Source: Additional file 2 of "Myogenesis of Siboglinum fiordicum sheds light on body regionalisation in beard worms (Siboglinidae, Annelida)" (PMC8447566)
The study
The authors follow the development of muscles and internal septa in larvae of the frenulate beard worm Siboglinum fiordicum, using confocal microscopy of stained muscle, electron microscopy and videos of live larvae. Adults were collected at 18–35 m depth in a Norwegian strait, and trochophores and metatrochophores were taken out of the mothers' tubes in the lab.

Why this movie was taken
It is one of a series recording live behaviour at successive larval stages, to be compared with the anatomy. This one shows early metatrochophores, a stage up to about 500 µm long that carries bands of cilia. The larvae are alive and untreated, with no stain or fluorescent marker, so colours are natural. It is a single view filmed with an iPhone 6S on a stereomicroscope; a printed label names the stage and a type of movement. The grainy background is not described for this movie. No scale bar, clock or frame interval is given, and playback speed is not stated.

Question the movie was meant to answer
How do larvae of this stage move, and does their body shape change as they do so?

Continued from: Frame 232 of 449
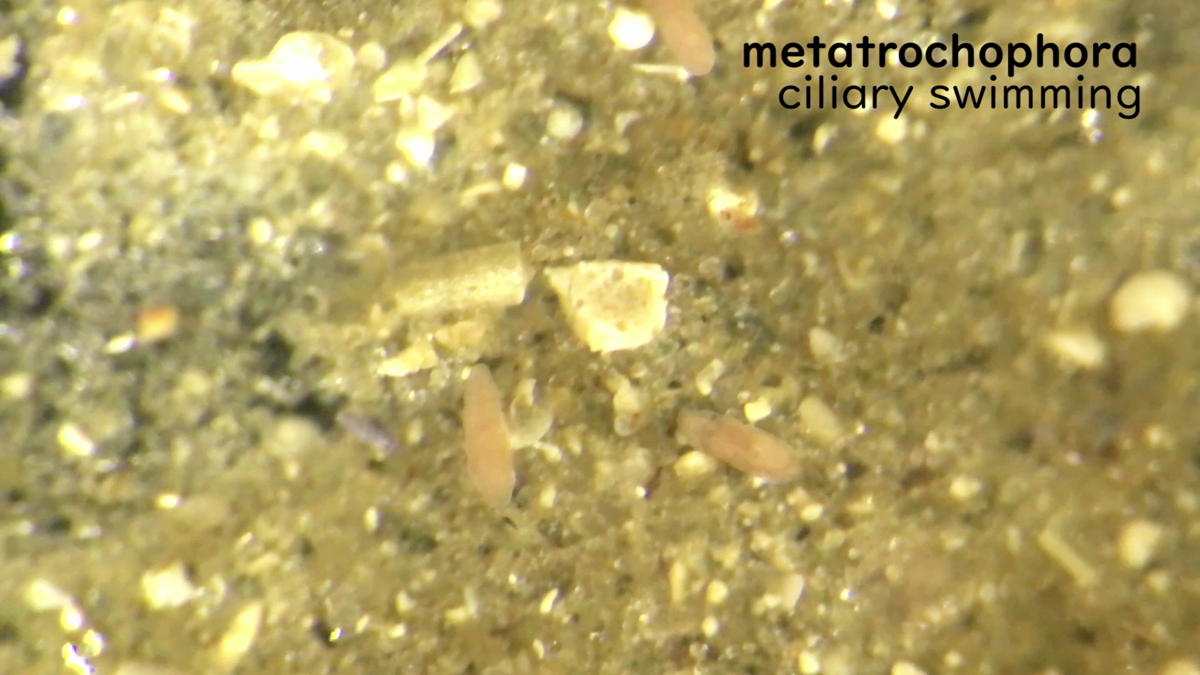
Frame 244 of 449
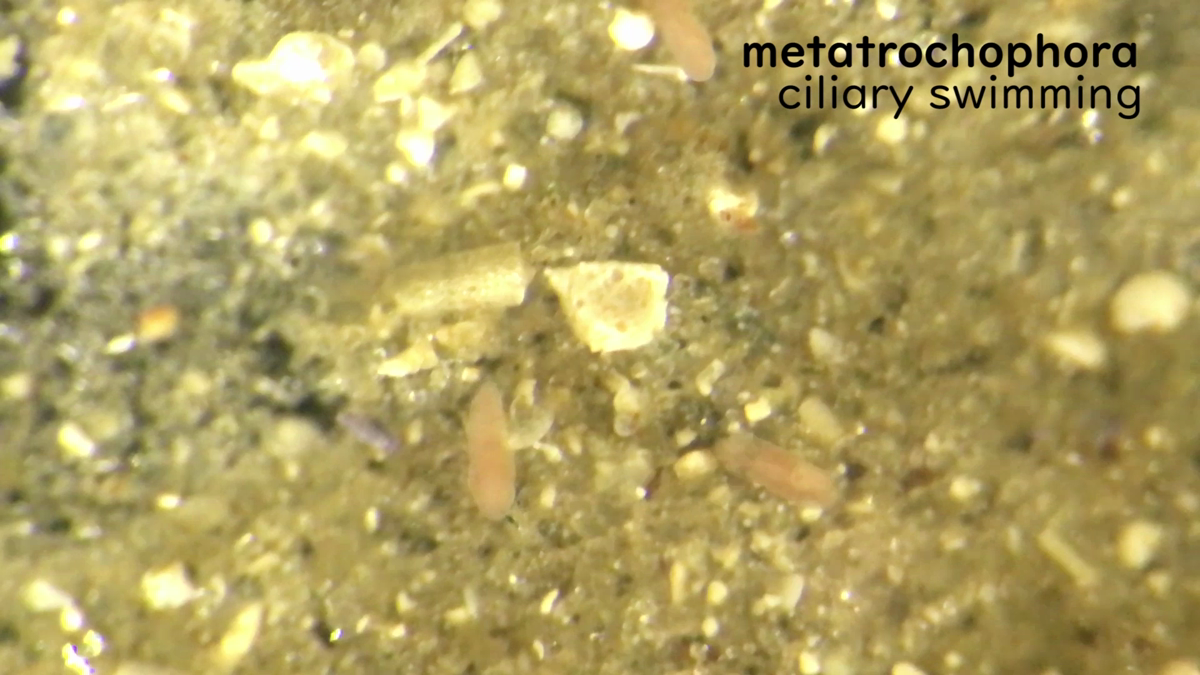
The second larva's cilia probably keep beating steadily: it glides by about a third of its body length in small, even steps, its denser, blunt end always leading and the narrow, translucent end trailing at a nearly constant distance. That fixed direction suits cilia whose power strokes all point rearward. The dark streak and paler patches in its core shift again, consistent with slow rolling, though tilt or lighting could contribute.

The larva near the tube-like fragment does not stop but creeps on by about a tenth of its length, so its thrust is weaker or its drag against the bottom greater. It also swings by about five degrees without visible bending. Its rear advances slightly more than its front, a shortening of only a few percent, too small to separate longitudinal muscle contraction from tilt.

The third larva edges slightly farther into view. All this matches the original run at the same spacing, so the replay reading holds and it adds no independent evidence.

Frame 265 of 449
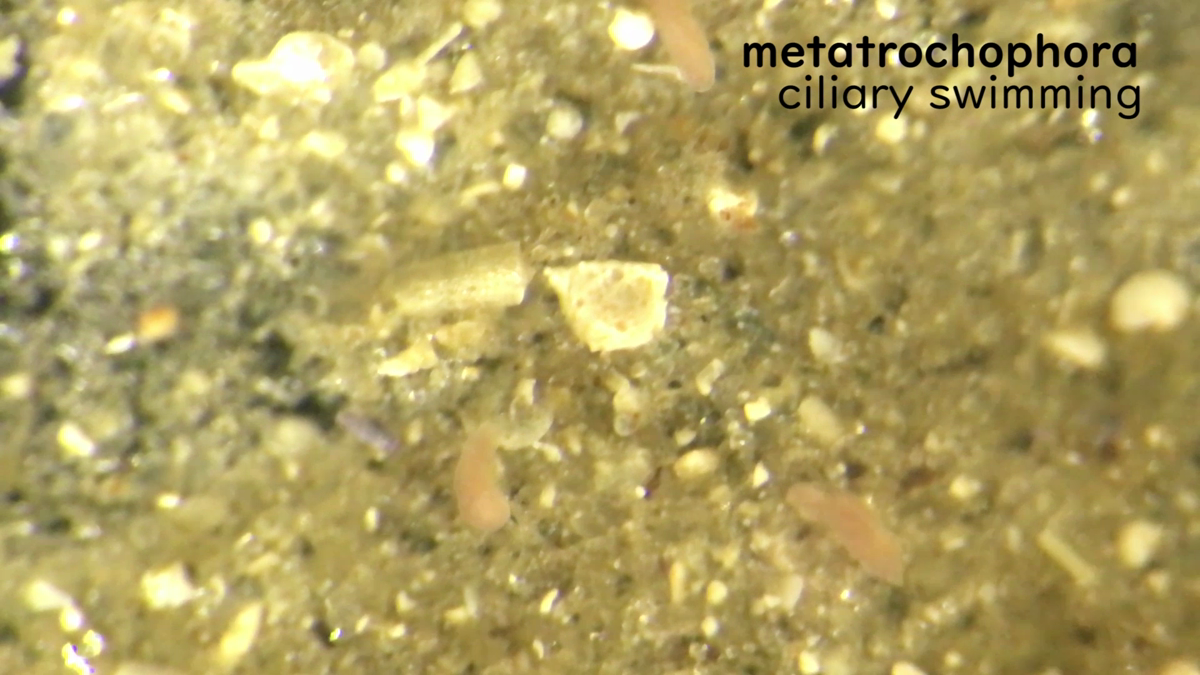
The two central larvae diverge: one keeps gliding, probably on its cilia, while the other almost stalls and changes shape. The second larva advances by roughly two-thirds to three-quarters of a body length. It also veers by 15–20 degrees, the front turning first while the translucent rear still lies nearer the old heading. That shallow arc suggests longitudinal muscles contracting more on one side, bending the body while cilia push it.

In the larva near the tube-like fragment, the rear draws in steadily while the front creeps. The trunk curves and loses a fifth to a quarter of its visible length, and about a sixth along its midline. One-sided muscle contraction could do both, but a body of constant volume should then widen by about a tenth, and this one instead narrows slightly, while its front takes on the look of a round, pale cap. Tilt out of the viewing plane therefore probably contributes.

The third larva edges farther in. The sequence matches the original run at the same spacing, so it remains a replay.

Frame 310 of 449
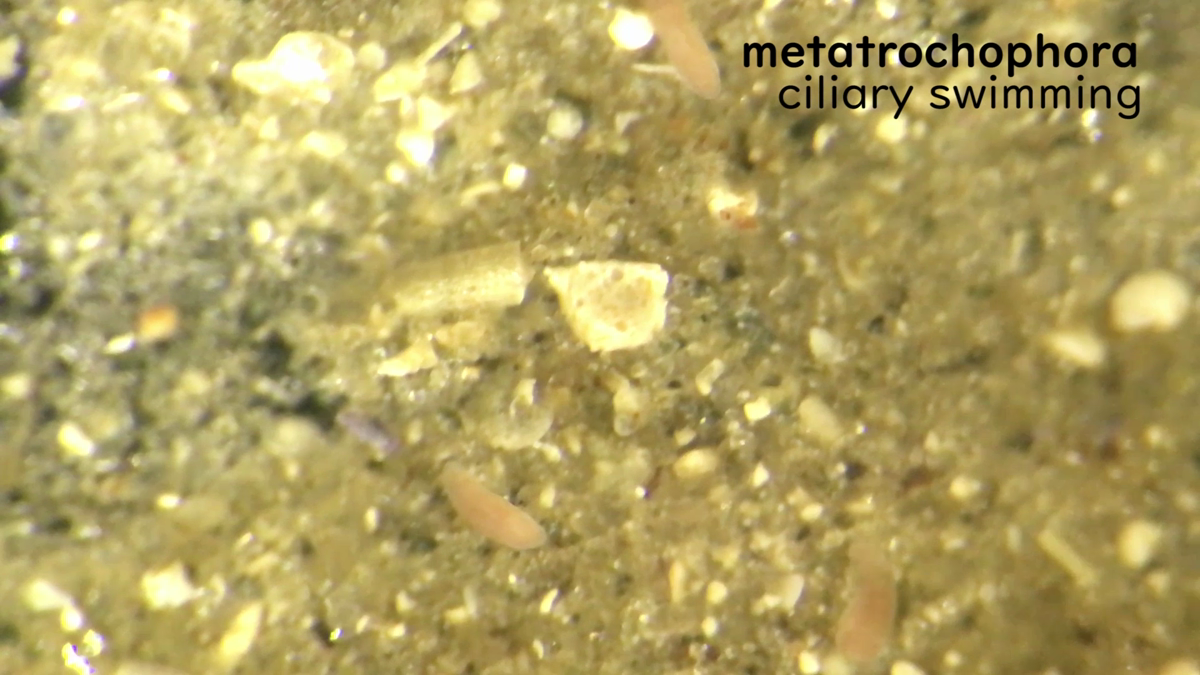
Both central larvae turn by bending, in opposite senses, while their cilia probably keep pushing. The second larva's dense leading part swings first, and the pale, narrow rear still points along the old heading. The trunk therefore arcs early, most sharply near the start of that pale section, then straightens as the rear follows. It ends about 55–60 degrees off course and half a body length farther on. Longitudinal muscles contracting on one side could form this bend, and a less yolky rear might flex more easily, though that is a guess. The rear also blurs, so tilt may explain part of its shorter outline.

The larva near the tube-like fragment bends more sharply still. Its front swings until it lies some 75 degrees from its rear, with the bend near mid-body, and then the rear swings round. It ends nearly straight, about 50 degrees off its old heading, having hardly travelled, and regains roughly an eighth to a quarter in visible length. It looks slightly slimmer, so muscle relaxation is plausible, perhaps with some return from tilt. The opposite turns argue against a shared current.

The third larva barely advances. These turns match the original run at the same spacing, so they remain replayed evidence.

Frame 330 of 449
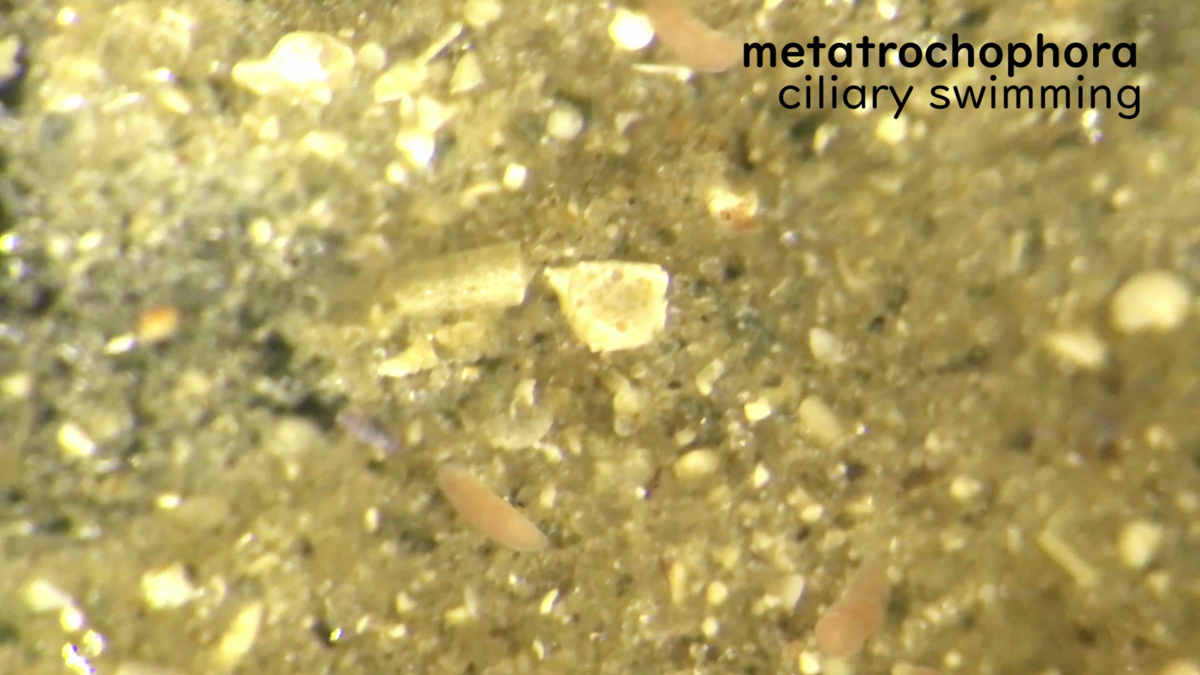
All three larvae now reorient more than they travel, so their cilia are producing little net displacement. The second larva turns gradually by about 25–30 degrees as its centre moves only about a tenth of a body length. Its broad front sweeps one way while its pale, narrow rear shifts slightly the other. No sharp arc shows, so unequal ciliary thrust probably turns it, perhaps with a slight bend by longitudinal muscle.

The larva near the tube-like fragment stays in place, ending straighter, slimmer and a few percent longer. Muscle relaxation fits, though a return from tilt could look similar.

The third larva bends late in the interval: the outer half of its visible body swings by about 30 degrees while the part at the edge of view keeps its direction, and its near outline becomes curved. That favours bending by longitudinal muscle over a rigid pivot, although its hidden rear limits the reading. A further pinkish body again enters at the edge of view near the second larva. All of this matches the original run at the same spacing, so it remains replayed evidence.

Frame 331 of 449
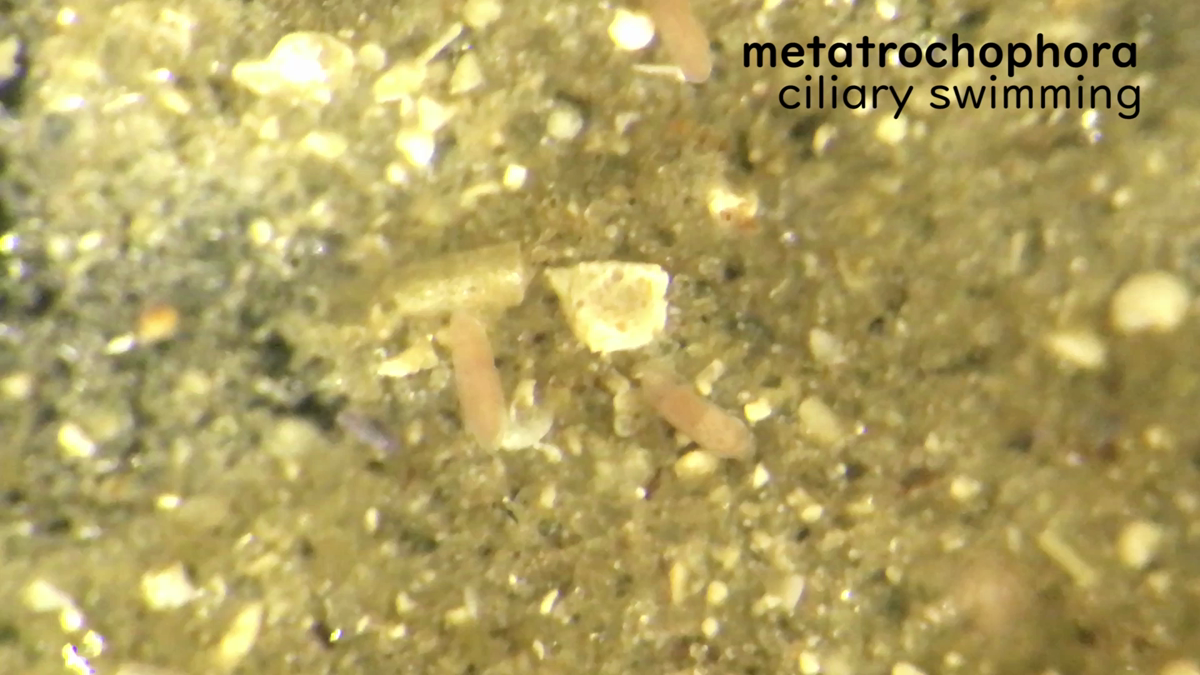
The larvae have not made this change themselves: neither cilia nor muscle could carry the two central animals one to two body lengths and reset all three headings in one frame while every sediment grain stays put. The movie has almost certainly jumped back to its starting moment, as it did 120 frames ago. One larva again touches the tube-like fragment and the other points away from the shell piece. The straight trunks therefore show no new muscle relaxation, and any repeat of the swim adds no independent evidence.

The second larva's body does look regionalised here: a paler section behind its blunt leading tip meets a denser trunk, whose rear fades to translucent. Uneven yolk could cause this, and the front boundary may mark a developing body region, but without stain that is a guess.

The blurred pinkish patch, absent just before the cut, is also back where it was at both earlier starts, as a replay predicts. It could be a fourth larva swimming above the focal plane, though it is too blurred to show any structure.

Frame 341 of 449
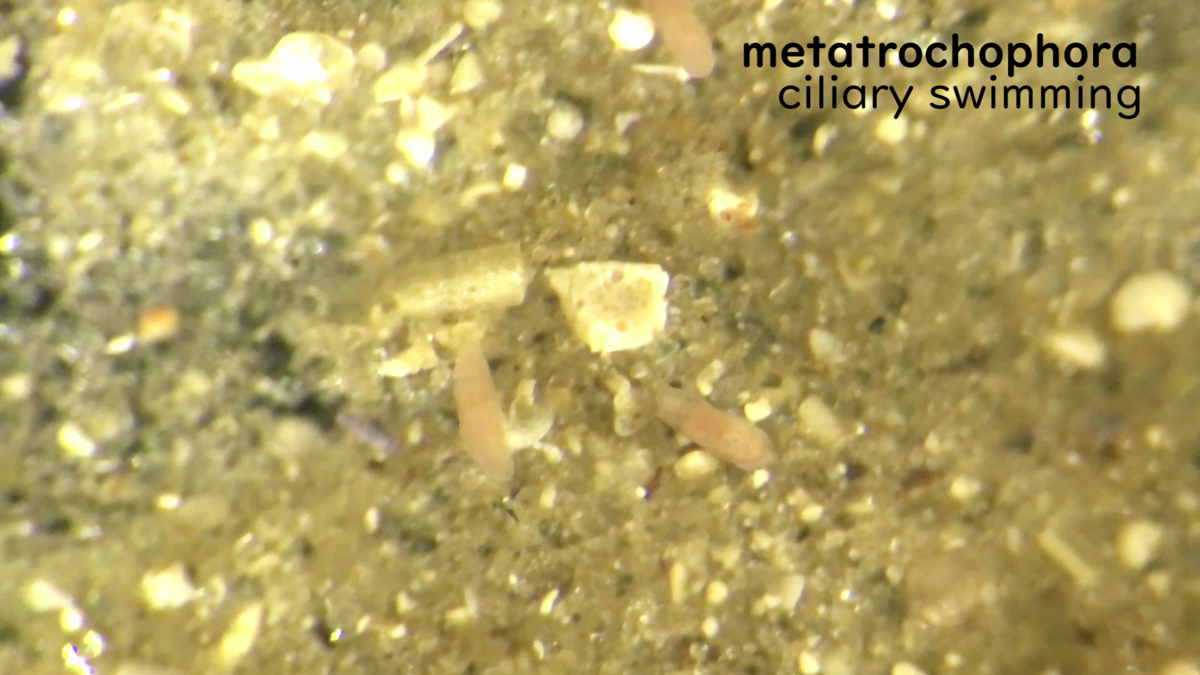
Cilia probably carry both central larvae in this glide. The one by the tube-like fragment advances about a quarter of its body length and clears the fragment, while the second covers about a sixth. In each, front and rear creep forward together with almost no change in length, so no muscular shorten-and-stretch cycle shows. Distances and headings match the opening glide again, so this is a second replay, not a third bout.

In the second larva, the paler front section and denser trunk behind it travel with the body, past grains that stay still. Their boundary therefore probably belongs to the animal, such as uneven yolk or a developing body region, rather than to lighting. Its narrow, translucent rear also shows more clearly.

The blurred patch drifts about a third of a body length, roughly opposite to the second larva, while the sediment stays put. That strengthens the guess that it is a fourth larva swimming above the focal plane, though drifting debris remains possible.

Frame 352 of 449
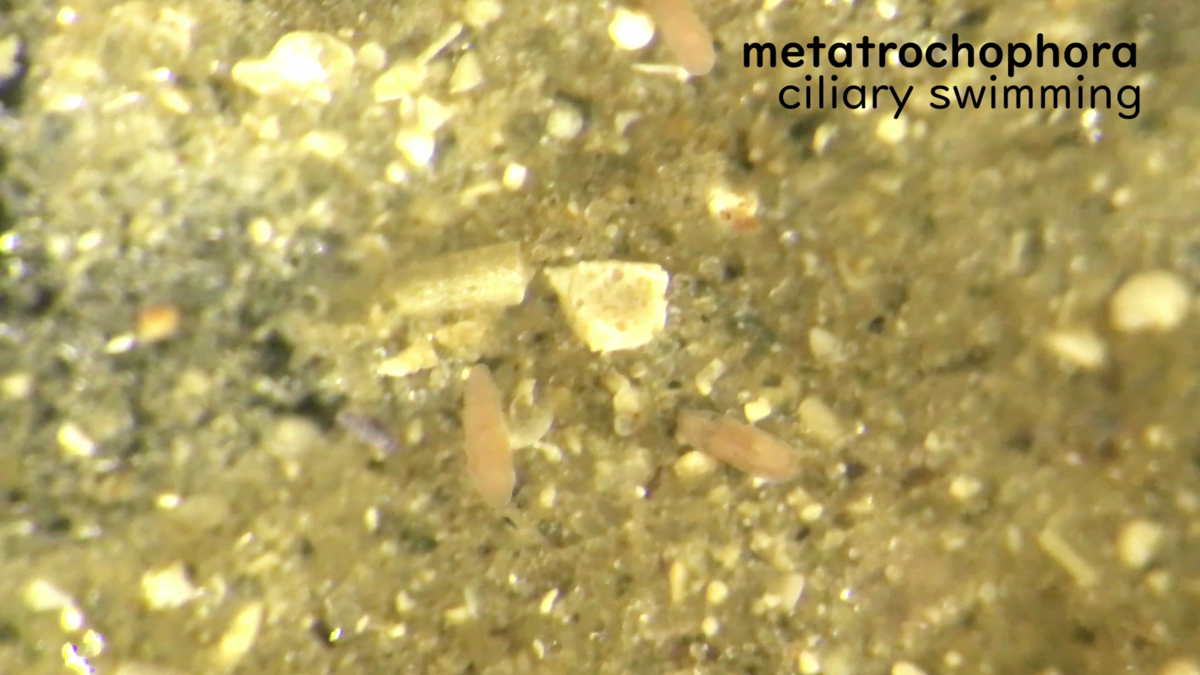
Ciliary propulsion probably continues in both central larvae, but their speeds now separate. The second larva glides on steadily, front and rear together, by about a fifth of its length. The larva near the tube-like fragment covers about a sixth, mostly in the first half of the interval, and then only creeps. Weaker ciliary beating or more drag on the sediment could slow it, and the unresolved cilia cannot decide. Each turns by roughly five to eight degrees as a nearly straight rod, so unequal thrust on its two sides is enough to explain the steering.

In the second larva, the dark core breaks from one compact patch into a streak and smaller patches while both ends stay pale. Slow rolling fits, suggesting that yolk is uneven around the trunk but sparse at both tips.

The match with the two earlier passes holds, so this is still replay. The blurred patch keeps drifting the same way, by about another quarter of a body length, and grows fainter. Steady travel on its own heading while leaving focus suits a fourth larva swimming up and away, but drifting debris is not excluded.

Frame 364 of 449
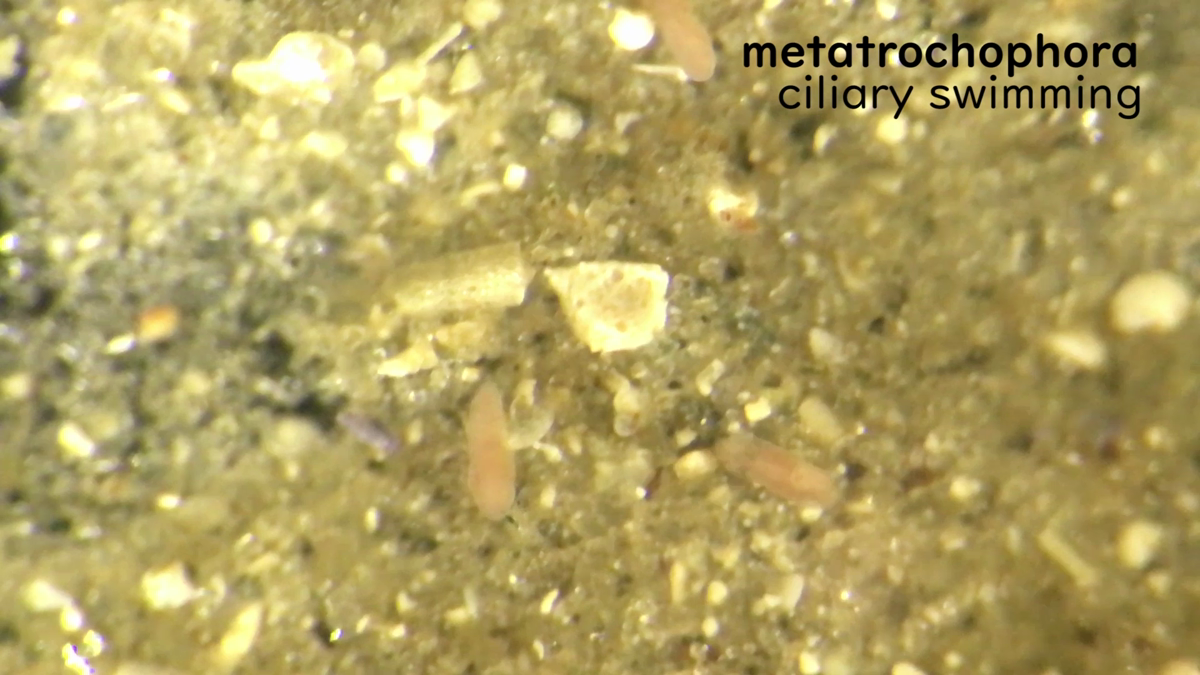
Cilia probably beat throughout this interval in both central larvae, because at this size viscous drag would stop a body almost as soon as thrust ended; neither could coast far. The second larva glides about a third of its length in even steps, blunt dense end first. Its translucent rear follows at a nearly constant distance, so no muscular shorten-and-stretch cycle is visible. The larva near the tube-like fragment still creeps about a tenth of its length, suggesting weakened thrust or extra drag from the bottom rather than a full ciliary stop.

That slower larva swings by about five degrees without clear bending, while its rear gains slightly on its front. The few percent of shortening could be early longitudinal muscle contraction or tilt. In the second larva, the dark core streak sharpens and then fades again, consistent with slow rolling of an unevenly yolky trunk. The third larva edges farther into view. All this repeats both earlier passes, so it remains replayed evidence.

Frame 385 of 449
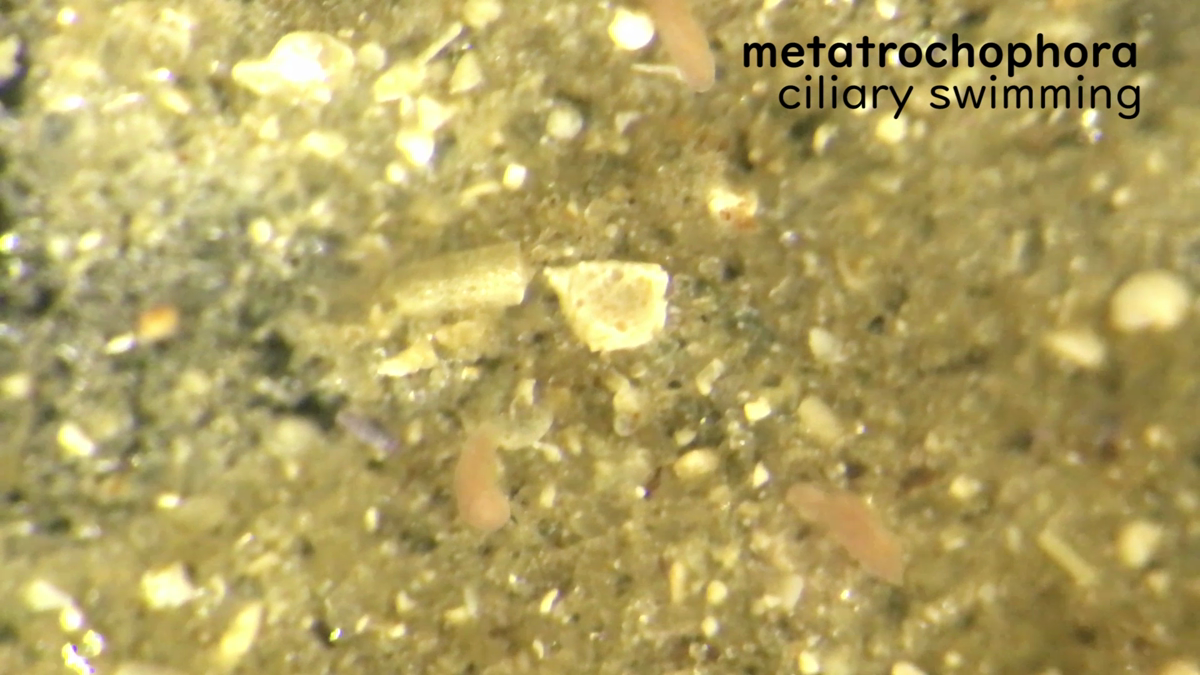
Cilia probably keep the second larva gliding while its trunk flexes, so propulsion and bending can occur together. It covers about two-thirds to three-quarters of a body length. Its dense front swings 15–20 degrees onto a new course while the translucent rear still points nearer the old heading. Longitudinal muscles contracting more on one side would produce this shallow arc and help to steer.

The larva near the tube-like fragment had already slowed before it curved, so bending did not start its stall. Its rear now draws in steadily while its front only creeps, costing a fifth to a quarter of its visible length, and the curve becomes plainest late in the interval. Gradual one-sided muscle contraction fits the curve, but the trunk narrows slightly instead of widening, its rear blurs and its front turns into a round, pale cap, so tilt probably adds to the apparent shortening.

The third larva edges farther in. Everything matches the two earlier passes, so this remains replayed evidence.

